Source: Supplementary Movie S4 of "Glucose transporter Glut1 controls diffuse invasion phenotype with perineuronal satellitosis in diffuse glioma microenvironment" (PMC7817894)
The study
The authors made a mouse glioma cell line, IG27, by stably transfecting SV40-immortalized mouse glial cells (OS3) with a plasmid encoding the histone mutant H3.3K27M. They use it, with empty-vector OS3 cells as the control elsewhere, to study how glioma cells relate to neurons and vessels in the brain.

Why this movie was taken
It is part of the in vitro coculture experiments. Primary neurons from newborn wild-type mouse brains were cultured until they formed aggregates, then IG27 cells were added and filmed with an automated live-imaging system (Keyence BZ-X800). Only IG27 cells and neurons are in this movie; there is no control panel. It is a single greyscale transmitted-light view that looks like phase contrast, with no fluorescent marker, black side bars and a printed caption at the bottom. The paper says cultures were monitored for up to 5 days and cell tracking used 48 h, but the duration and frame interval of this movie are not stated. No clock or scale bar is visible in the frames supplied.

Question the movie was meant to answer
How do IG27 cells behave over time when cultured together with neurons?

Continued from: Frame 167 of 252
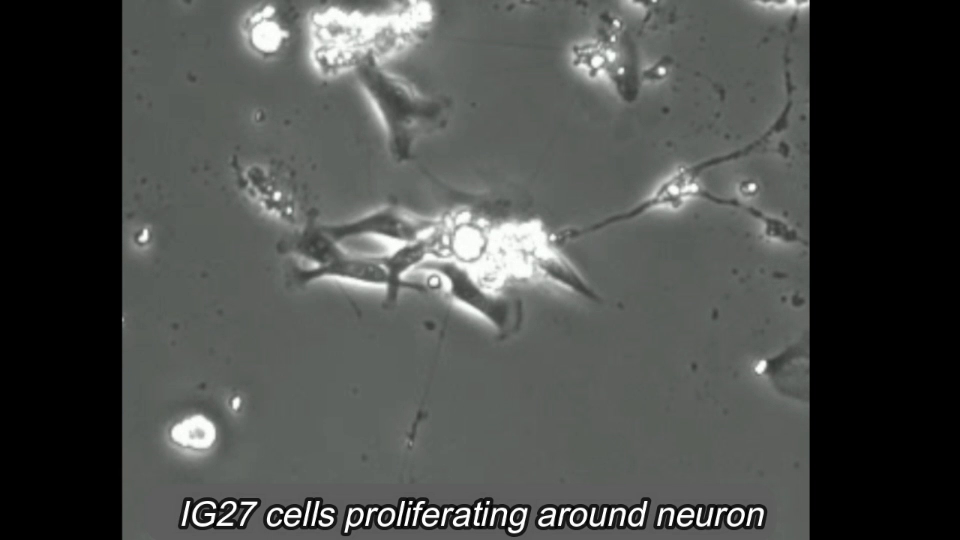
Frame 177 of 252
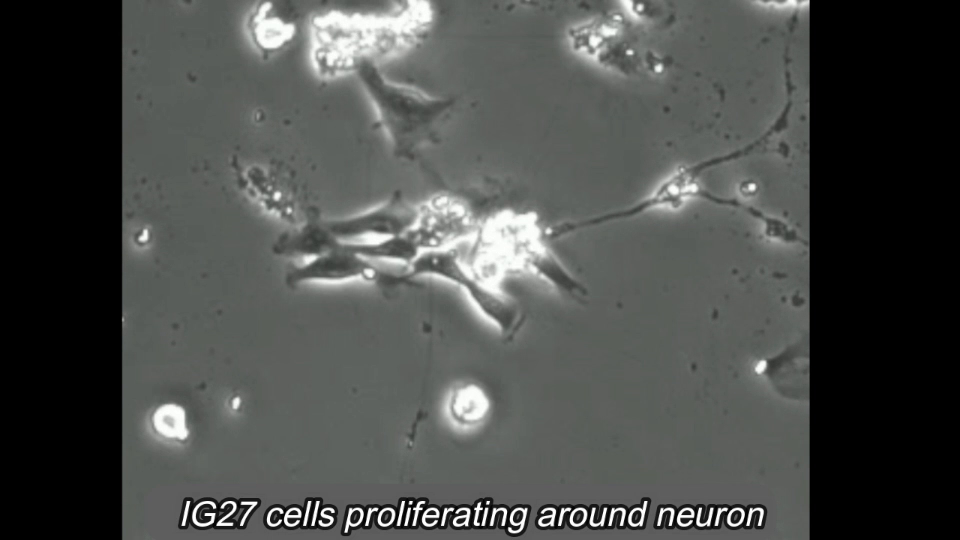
The presumed IG27 cells are drawing together again into elongated, joined spindles, while the rounded cell at the aggregate's edge is lost. After a held image, one step replaces that sphere with a cluster of small granules and blebs, now separated from the aggregate by a gap. A round, haloed cell also appears on open substrate below. The sphere may have detached and landed there, as weakly attached mitotic cells can, or it may have fragmented by apoptosis and the round cell arrived separately. No daughter pair is visible, so this candidate gives no evidence of division.

The gaps between flank cells narrow, and the cell beneath the aggregate stretches into two bulges joined by a thin waist: one cell under tension, or two in tandem. The count stays at six or seven. The thread's upper end swings back, consistent with attachment to these moving cells.

The aggregate draws back slightly towards the group, and the neurite's tip and bead swing the same way by a similar small amount, while the soma stays fixed. This suggests that the aggregate, more than the shortening far-end wedge, loads the neurite. Near the top, the tapered cell spreads into several points. The lower-left body shifts while remaining round, suggesting weak attachment.

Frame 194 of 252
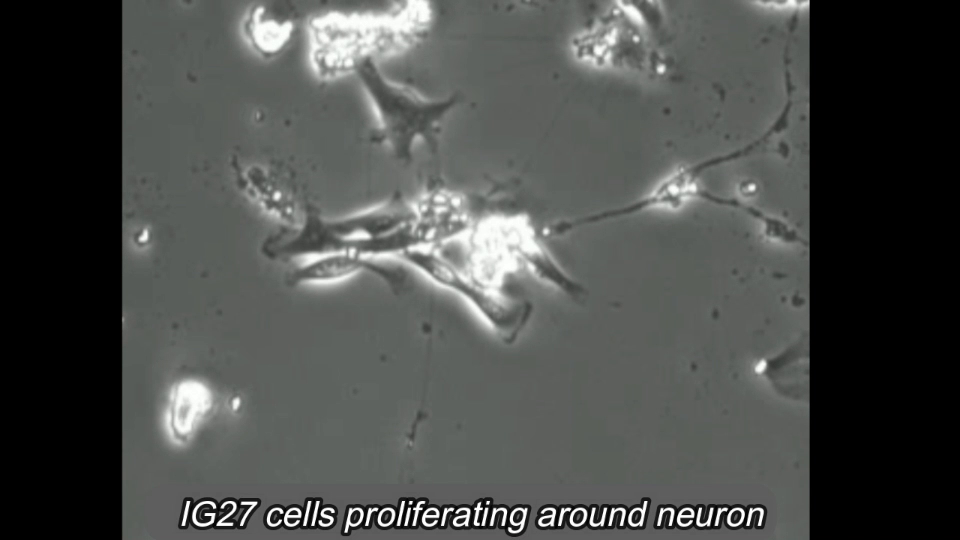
The presumed IG27 cells keep tightening into a spindle network, while the loose round cell disappears from open substrate. After a held image, one step brings the flank cells together along a continuous bright boundary, with an oval, probably nuclear outline now visible in the lower one. The cell beneath the aggregate loses its thin waist and ends in a broad, concave foot, as tension between adhesions would produce; whether it is one cell or two remains unclear. I still count six or seven profiles.

The round cell leaves no spread cell or daughters where it lay, so it was weakly attached. In the same step the lower-left body elongates and nearly doubles its refractile area, a gain not far from the lost cell's own area. That cell may therefore have drifted onto it, although swelling or re-spreading could also enlarge it; no furrow separates daughters. The granular cluster stays beaded, which could be blebbing death.

The aggregate draws back slightly, opening a gap to the neurite, whose tip and bead follow by only about a third as much. The bead therefore probably belongs to the neurite, and any link to the aggregate is slack or lightly loaded in this step.

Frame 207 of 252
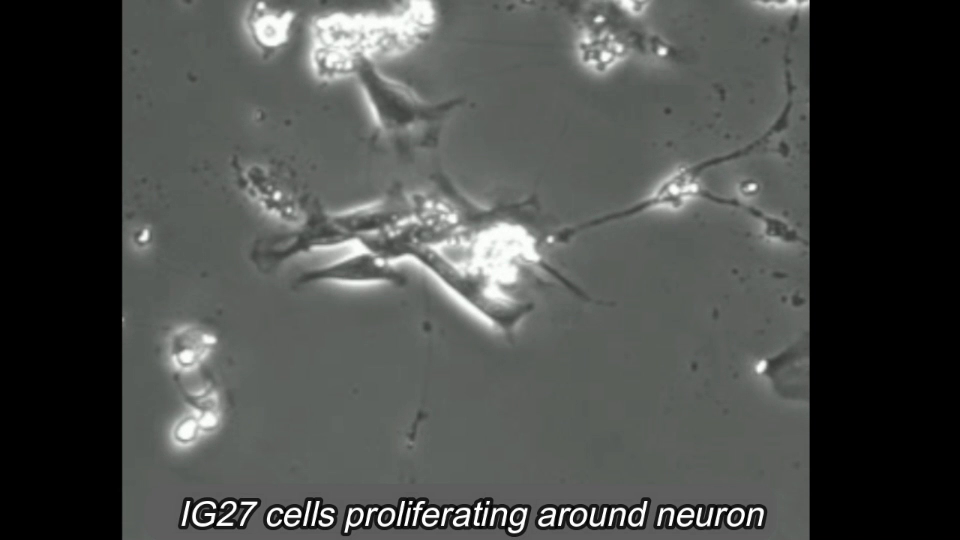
The presumed IG27 cells loosen again and become more polarised, while the lower-left body breaks into two clusters. In one step, the lower flank cell peels from its neighbours and narrows into a dark spindle; after a held image, a second step leaves it touching them near a small bright bead, while the outer cell spreads a ruffled lamella. Along the group's upper edge a thin process extends and then broadens into dark branches, and the far-end wedge thins to a long, fine tip. Local protrusion against contractile tension probably drives this exchange of contacts. I still count about seven profiles.

The lower-left body first becomes a hollow, lobed ring with dark fringes and a tail of small spheres, then two unequal clusters joined by a pale bridge. The translucent pieces could be apoptotic fragments, but the dark fringes look like re-adhering edges. In a companion IG27-neuron coculture a rounded cell blebs in much this way and then re-spreads, so death cannot be read from the shape, and neither can division. Proliferation remains unproven.

The granules beside the aggregate now lie flatter over dark cells, so they may be debris on living neighbours. The neurite's tip and bead swing by a few percent of its length, the same way as the aggregate.

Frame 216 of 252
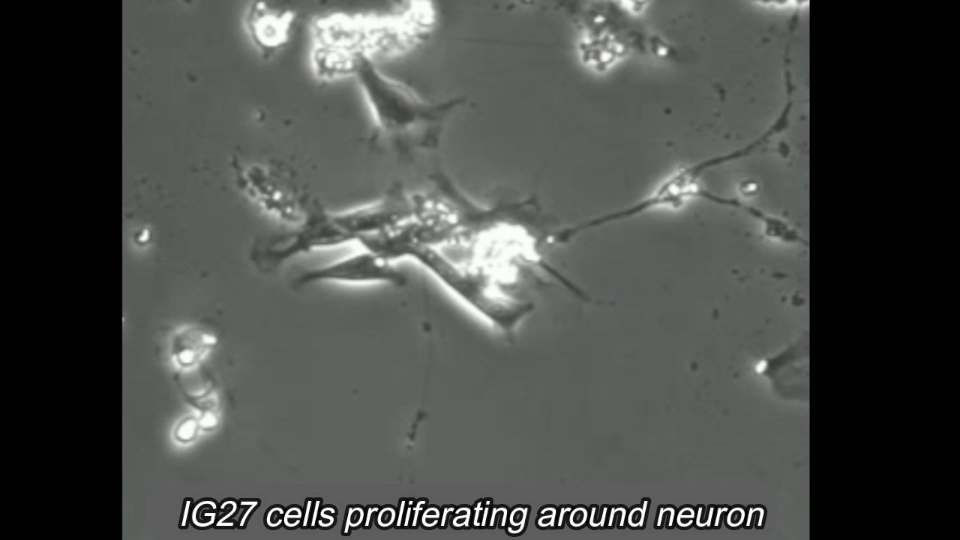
The coculture shows no biological change over this interval. The splayed, presumed IG27 cells, the aggregate, the neuron and its terminal bead all keep their outlines, and even the outer cell's ruffled lamella and the far-end wedge's fine tip stay fixed. Living lamellae normally remodel, so this is most likely another held image, not evidence that the cells have settled. The two lower-left clusters and their pale bridge are equally unchanged. Dark, curved margins along the bridge could be thin processes of a living cell, so apoptotic fragmentation and re-spreading stay open, and the count stays at about seven.

The held view does show a granular body full of dark, vacuole-like spots abutting the outer end of the group, with small particles scattered around it. It is probably a stressed or degenerating cell, though a cell loaded with engulfed debris could look similar. If it spreads or crawls it is alive; if it breaks up in place, death is more likely.

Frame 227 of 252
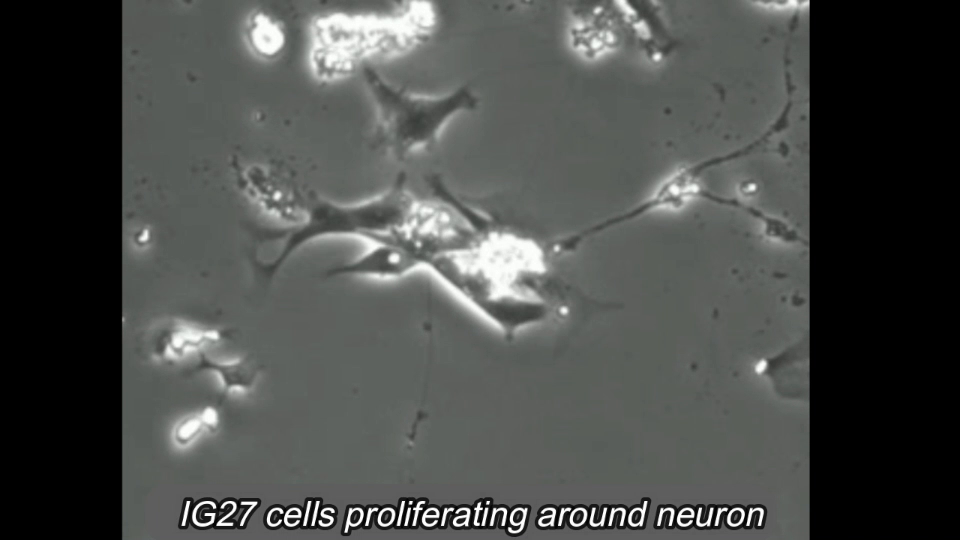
A living cell spreads out of the lower-left clusters, so apoptotic fragmentation cannot explain that whole body. In one step, a dark, flat cell replaces the pale bridge; after a held image, it pulls into several points with concave edges, as adhesion and contractility would produce. The upper cluster also flattens and extends dark tips, perhaps as a second spreading cell, while the lower one stays refractile. Daughters re-spreading after a blebbing division are plausible, but so are two neighbours that had rounded up together, or a survivor beside a dying cell, since no furrow was seen. In a companion IG27-neuron coculture, rounded, blebbing bodies re-spread once as a single cell and once as two.

In the main group, the presumed IG27 cells exchange protrusions: the outer lamella becomes a curved, tapering arm, the upper branches draw back into a spindle, and the far-end process gives way to a faint sheet. The foot beneath the aggregate darkens into a thicker body. I still count about seven, so local growth remains unproven.

The tapered cell near the top becomes three-pointed and its tip hardly follows the clump, weakening the idea of hauling. The granular, vacuolated body neither crawls nor breaks up. The neurite's tip and bead drift with the aggregate again, by a small amount, so the two are probably linked.

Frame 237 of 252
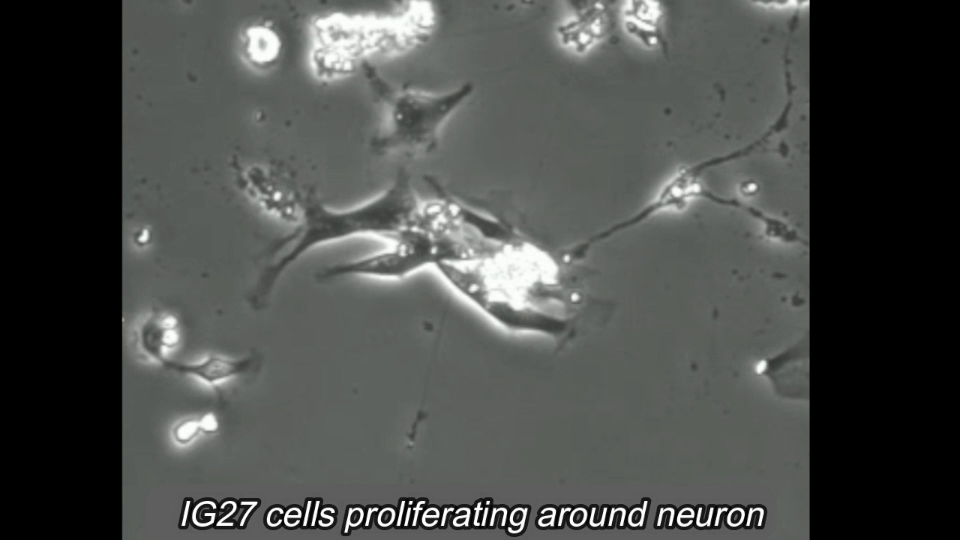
The presumed IG27 cells stretch into longer spindles as the aggregate shifts outward to the neurite. After a held image, one step lengthens the cell beneath the aggregate along a taut lower border to a fan-like foot, while the outer arm extends and the lower flank cell thins. Adhesion at these tips, pulled against contractile bodies, could drag the aggregate. The neurite's tip and bead move the same way by nearly as much and the neurite shortens slightly. This is the largest of several shared shifts while the soma stays fixed, so physical attachment is likely, though coincident retraction is possible. The thread's upper end swings too.

The granular mass flattens, exposing a pale sheet beneath; it may be an eighth profile or part of a neighbour, so local growth stays unproven. At the lower left, the flat cell becomes a spindle with a nucleus-like outline, linked by a thin process to the upper cluster, now partly spread. Sisters are plausible, but neighbours making contact would look the same.

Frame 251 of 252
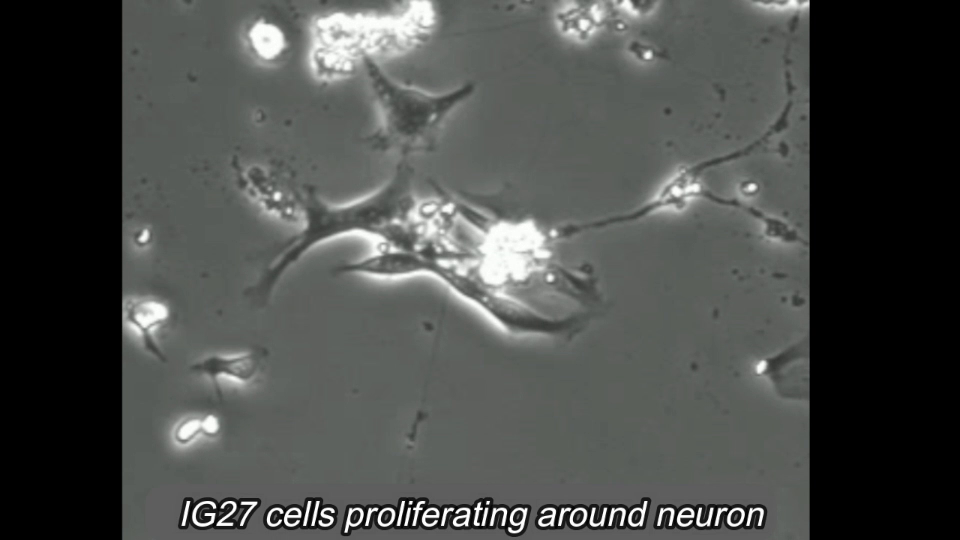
The presumed IG27 cells re-spread around the aggregate, which is drawn back among them, and the neurite follows it. After a held image, one step compacts the aggregate and shifts it toward the upper flank; the neurite's tip and bead swing the same way by a similar distance and the neurite lengthens slightly from its anchored soma. Having now moved together repeatedly and in opposite directions, they are probably physically attached, so coincident neurite retraction is less likely; a synapse still cannot be inferred.

The cell beneath the aggregate flattens, and a pale sheet ending in a dark, spread profile opens at the far end. This could be an eighth cell or the former wedge. Near the top, the tapered cell keeps its upper tip on the clump while its opposite fringe comes close to a process rising from the group, so it nearly bridges the two.

At the lower left, the linking process breaks; one cell shortens and the other draws away with a tail, leaving sisterhood unresolved.

Overall, distinguishable profiles rose from about four to seven or eight, compatible with proliferation, but recruitment and unmasking remain alternatives because no division was resolved.

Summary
Presumed IG27 cells attach to a probable neuronal aggregate and remodel around it. They alternate between actin-driven spreading and actomyosin pulling while keeping contact with one another. No clock is shown, and the movie is about 22 images each held for ten frames, so times are frame numbers and rates cannot be read.

At frame 35 a few cells touch the aggregate. By frames 57–77 they pack together and draw it inward by about its own width per step, and a neighbouring neurite lengthens toward it while its soma stays anchored. Around frames 107–117 flat cells emerge from a refractile mass and form an aligned patch. From about frame 147 the patch loosens into joined spindles that repeatedly tighten and splay, still around the aggregate at frame 251.

Some cells round up, and one sphere gives way to blebs at frame 177. At the lower left, a body rounds by frame 135, breaks into clusters by 207 and yields spread cells by 227–251. The anchored neuron survives with little change in shape. H3.3K27M and SV40 transformation probably support cycling, but neither is observable here.

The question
Partly answered. IG27-like cells stay with the aggregate, spread, polarise, pull and form a larger network around it (frames 57, 117, 194, 251). Distinguishable profiles rise from about four (frame 57) to six (107) and seven or eight (251). That is compatible with the caption's "proliferating", but recruitment and unmasking of overlapped cells could also raise the count, and no furrow or clear mitosis is resolved. The best division candidates are a round cell that becomes lobes with two grey centres (frame 57), and a second that gives way to a body with two dark patches and then to flat profiles (77, 87, 107). Those at 135 and 167 are weaker. Cell identity is unmarked, and some cells move away or stay apart. Without a matched IG27-alone or OS3 panel, the movie cannot show that neurons attract these cells or stimulate their growth.

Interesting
First, the neurite's tip and bead follow the aggregate in most steps, by small amounts from frame 177 to 227, then clearly outward at 237 and back at 251, while the soma stays fixed. Step-to-step movements of the two correlate strongly (about 0.96 from frame 187). Glioma traction may load neurites mechanically. I am fairly confident of attachment, but not of a synapse; at 194 the neurite followed only partly, so the link can be slack. Traction-force imaging with blebbistatin, and severing the neurite by laser, would test this.

Second, the lower-left body rounds, blebs and breaks up, yet spread cells appear there by frame 227. This could be a blebbing division, neighbours that rounded together, a loose cell that landed there around frame 187, or recovery from early apoptosis, known in other cells as anastasis [PMC6170572]. In the companion, clocked IG27–neuron movie, one rounded cell blebs and re-spreads as a single cell within about three hours, and another blebbing body ends as two spread cells. Rounding with blebs therefore proves neither death nor division. Histone-labelled IG27 cells with a caspase-3 reporter and shorter intervals would separate these.

Third, the network's outer cell comes to abut a granular body that had stayed in place since frame 35 (frames 194–251). It may be anchoring to, or sampling, debris from a dead cell. Contact is fairly likely; engulfment is a guess. Labelled IG27 membranes with pHrodo-tagged debris would show uptake.

